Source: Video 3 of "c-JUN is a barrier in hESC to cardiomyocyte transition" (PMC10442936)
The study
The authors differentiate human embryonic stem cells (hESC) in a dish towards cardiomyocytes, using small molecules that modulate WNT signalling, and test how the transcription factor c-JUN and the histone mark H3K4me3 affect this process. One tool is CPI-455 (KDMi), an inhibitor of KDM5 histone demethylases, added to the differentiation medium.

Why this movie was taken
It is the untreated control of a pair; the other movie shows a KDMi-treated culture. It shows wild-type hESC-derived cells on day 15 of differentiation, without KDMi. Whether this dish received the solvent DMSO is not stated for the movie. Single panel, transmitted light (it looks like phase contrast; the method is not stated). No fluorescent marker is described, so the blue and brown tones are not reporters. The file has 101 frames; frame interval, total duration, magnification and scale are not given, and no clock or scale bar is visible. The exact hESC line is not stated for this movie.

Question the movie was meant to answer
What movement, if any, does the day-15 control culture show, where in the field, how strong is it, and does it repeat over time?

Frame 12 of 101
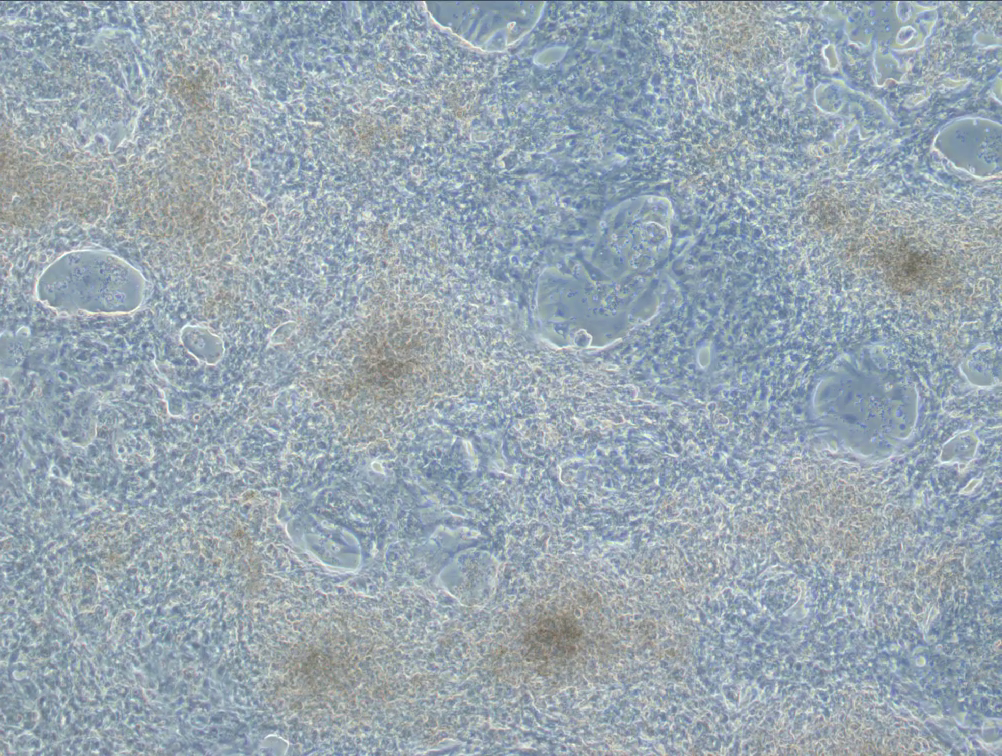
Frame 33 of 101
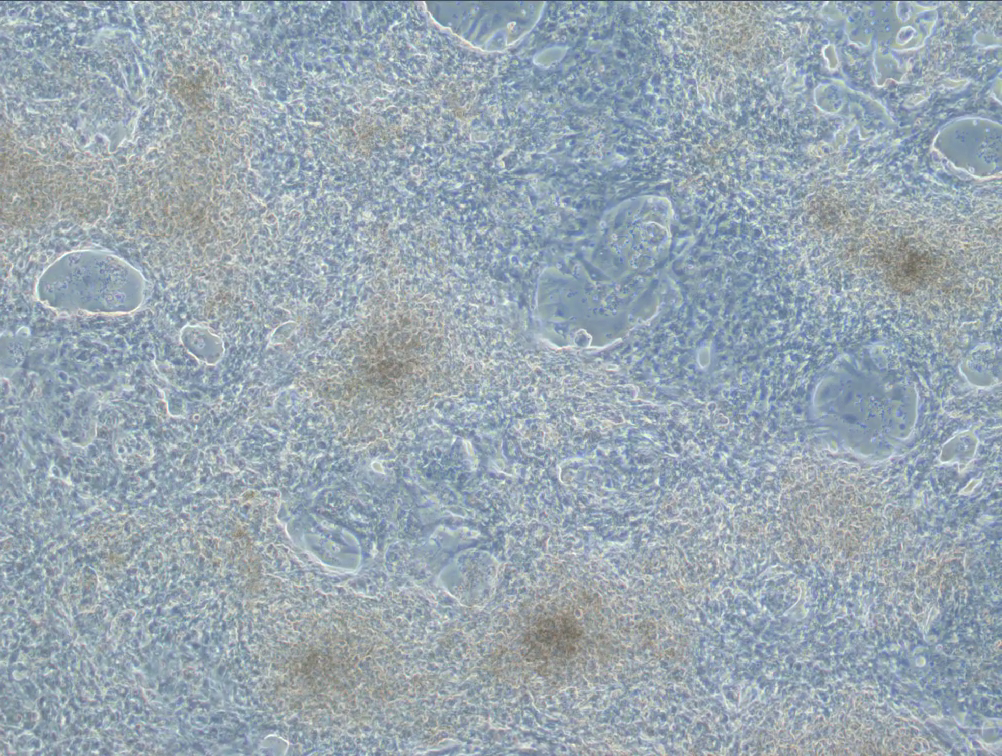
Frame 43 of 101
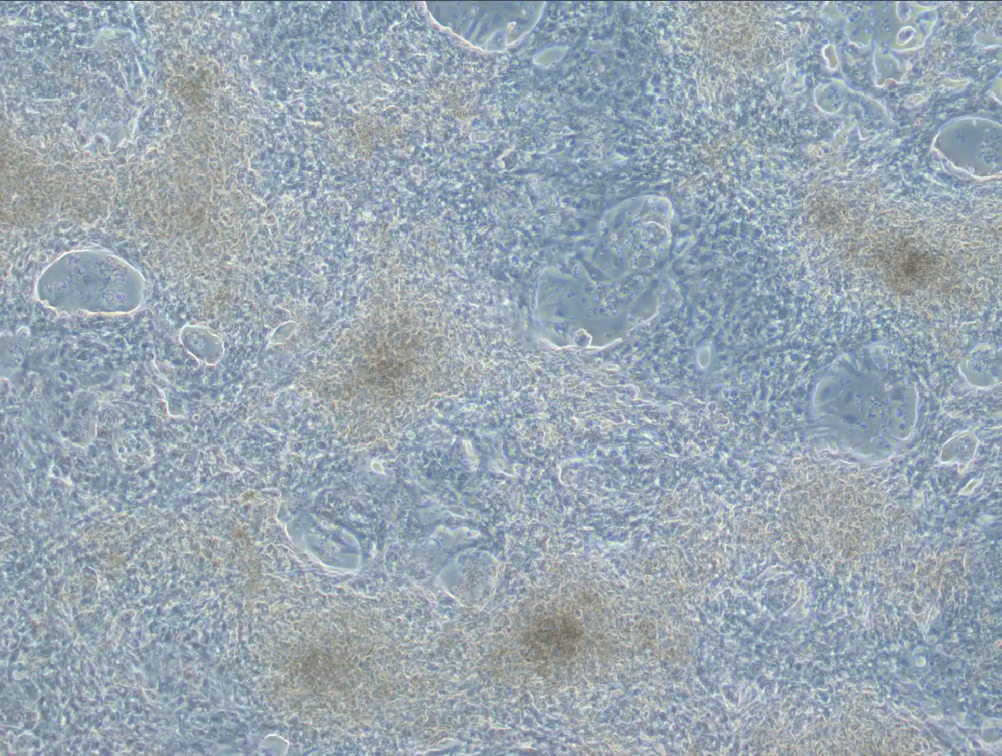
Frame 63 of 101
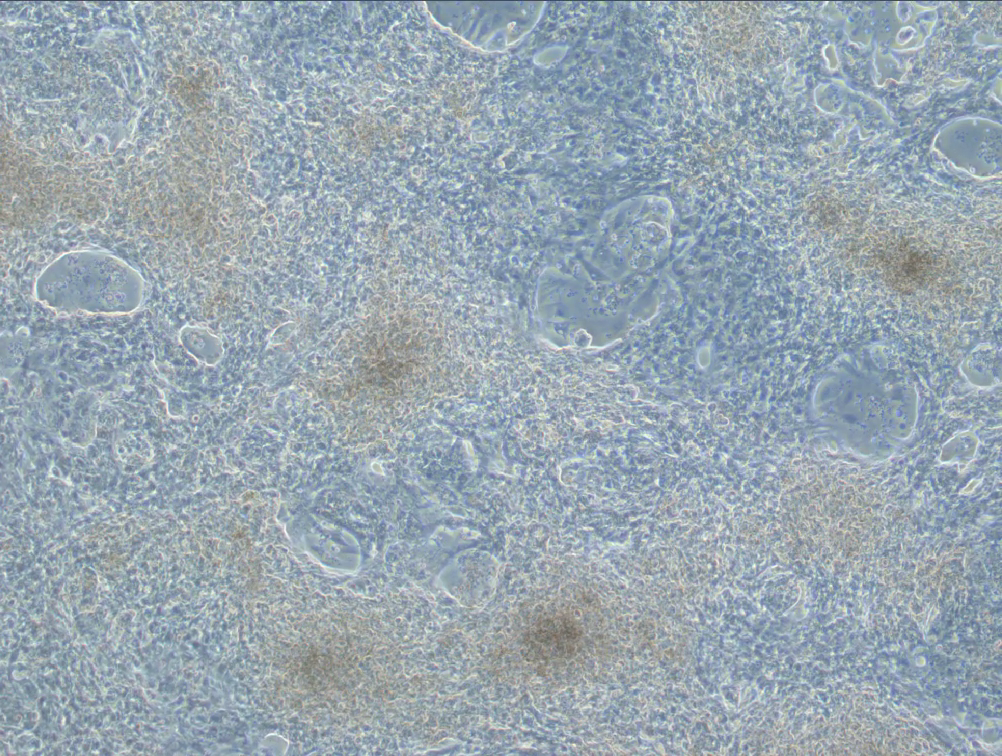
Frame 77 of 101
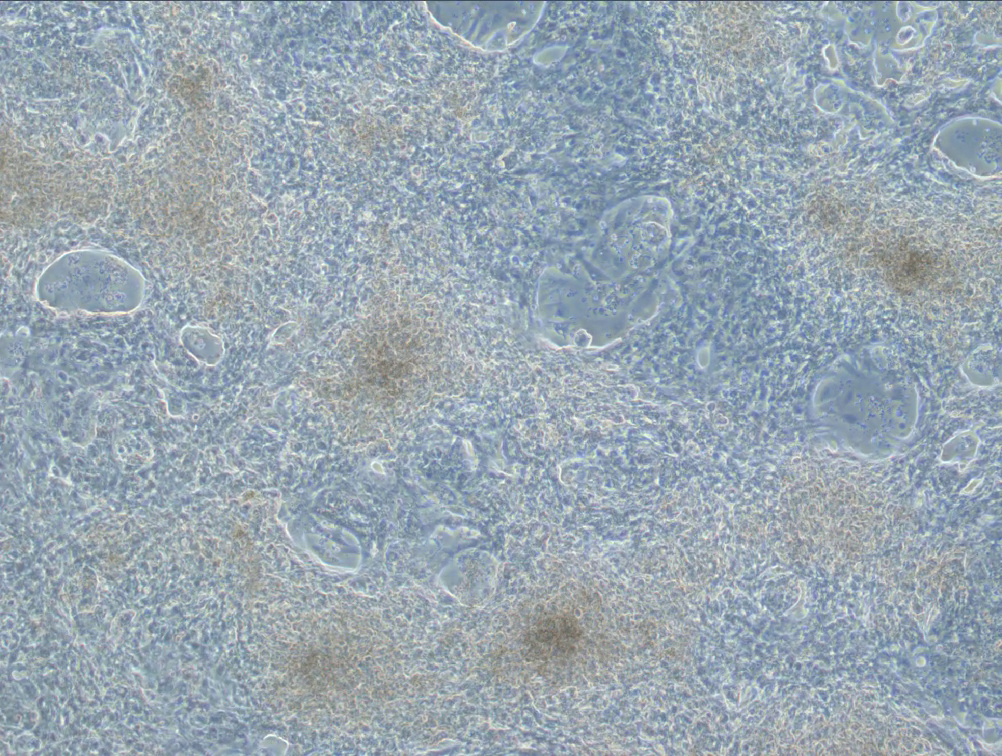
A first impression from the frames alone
Oval pair is held displaced for most of a cycle and released only when far tissue contracts. Seen: the kymograph shows the inner rim displaced for about three to five frames in beats 1 to 4, but from about frame 48 to 57 in beat 5, although the leading mound has almost fully relaxed by 56. Rapid return coincides with far-side shortening in the completed beats (about 8, 18, 30, 40 to 42 and 58). Inference: return may be driven mainly by antagonistic contraction across the sheet, with passive recoil slow without it. Otherwise, cells near the oval pair had one prolonged contraction, such as a long action potential or afterdepolarisation. These differ biologically: the first makes local 'relaxation time' a whole-sheet property, so motion-based relaxation measurements could be misleading.

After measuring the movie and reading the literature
A missed contraction leaves heart cells displaced longer
In one of nine mapped beats of a sheet of lab-grown human heart cells, the contraction did not reach most of the upper half of the view, and two openings at the edge stayed displaced about three times longer than usual, until that half contracted again.

What cannot be tested comes first: this is one event, in motion data only. Without calcium, voltage or force, cause and mechanism are inference.

The day-15 control culture contracts in a repeating sequence. A mound at lower left shortens every 10-11 frames; shortening then runs through the lower field and an oblique strip, passes an upper-left gate and enters the upper half. The large oval and its smaller neighbour lie at the left end of the strip. They are displaced by contraction below and come back as strip, gate and upper half shorten.

The reader's observation is real. The large oval is normally displaced for 2.8-4.6 frames, but for 12.4 in the beat that starts at 46, 1 of 8 displaced beats; the small opening gives 11.3 against 3.4-5.8. A second tracker agrees, though it compresses the large oval's amplitude. The recording did not stall.

What the reader missed is why. In that beat the contraction stops along the strip: 13% of the upper area shortens, against 61-85% in the 8 other mapped beats, while the lower area shortens normally in all nine. Delay to the upper site had grown over four beats, 2.7, 3.5, 4.2, 5.3 frames. This resembles Wenckebach conduction failure, but the gate does not show the growth cleanly and delays do not grow again afterwards. The next upper contraction, at 57-58, starts at the top nearly together with the mound, so a second pacemaker or another route remains possible.

Does the upper half release the pair? Large-oval recoil is fastest within about one frame of upper contraction in 8 of 8 displaced beats, including the long one, and time displaced follows the delay. That supports an opposing pull, as correlation. The strict claim, release only then, fails: about half the return had already happened in beats 2-4, a quarter in the others. The small opening was released more slowly than usual, 0.88 against 2.1-2.8 px per frame. At frame 66, with the mound relaxed and the upper half long, the oval was at 1.5 px, not 3.4 as at 56. Tissue beside the oval also stayed shortened for 9 frames, against 1-6; it had mostly relaxed by 56, before release, but a longer local contraction probably contributes. The mound relaxed normally, so this is not a whole-sheet rule.

None of three other movies shows a clear equivalent; one of them is too coarsely sampled. The source paper did not measure beating. Neighbour effects on motion timing and slow conduction are already published. This is one instructive case of a known kind.

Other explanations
1) Prolonged local contraction (long action potential or afterdepolarisation), about 20% as main cause, likely contributor. For: left edge below -1.0 for 3, 3, 4, 6, [9], 1, 3, 3, 4 frames (other reference 2, 3, 3, 4, [9], 1, 3, 3, 3). Against: it relaxed to -0.7 by 56 with the oval still at 3.4 px, before far contraction, and shortened a little again at 57-58 (-1.4). Its lengthening also follows the growing upper delay, so it may be a consequence. Not separable without calcium.
2) Passive/viscous return with no role for the upper half, about 10%. Against: recoil accelerates at 57-59 and is fastest with upper contraction in 8 of 8 beats. For: partial early return in every beat.
3) Two weakly coupled pacemakers, upper one skipping or reset, about 30% as cause of the missed beat. For: at 56-58 the upper half starts at the top nearly together with the mound, and delays do not grow again afterwards. Against: it follows the mound through strip and gate in the other 7 beats that reach it. Same mechanical reading.
4) Stall, splice, drift or focus artefact, under 2%.
5) Lower-right tissue as antagonist: rejected, it shortened on time at 48.8 without recoil.

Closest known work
Nearest opened: PMC9299844 (passages): hiPSC-CM monolayers on rigid surfaces have multiphasic contraction and longer contractile duration despite identical action potentials; in its model stronger cells stretch neighbours. Same: neighbours shape local motion timing. Left as new: one missed beat giving a within-dish comparison, with hold length following the delay of the opposing region. PMC7511828 (passages): motion vectors with field potentials in hiPSC-CM sheets; contraction and relaxation order differ from excitation; centre possibly passively stretched. No dropped beat in passages read. PMC4585316 (passages): slow, heterogeneous conduction in stem-cell-derived cardiomyocyte strands; block discussed but not observed. PMC5339708 (passages): low hESC-CM conduction velocity at day 18, rising later. PMC8828044 (not opened): asymmetrically paced engineered heart tissue. Wenckebach searches returned mainly clinical reports; the search covers titles and abstracts only.

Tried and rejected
Frame stall or duplicates. Lower-right tissue as antagonist. 'Released only when far tissue contracts', strict form: part of the return comes earlier in every beat, about half in beats 2-4. Upper strain alone sets oval position: contradicted by frame 66 versus 56. Whole-sheet relaxation needs far pull: rejected, since the mound relaxed in 6.9 frames in beat 5 while the upper half was silent (others 5.1-6.7). Reference-frame effect: rejected, frames 85-87 give the same results. First second-tracker attempt failed on a software argument, replaced in a check. Frame interval unknown, so nothing is given in seconds.

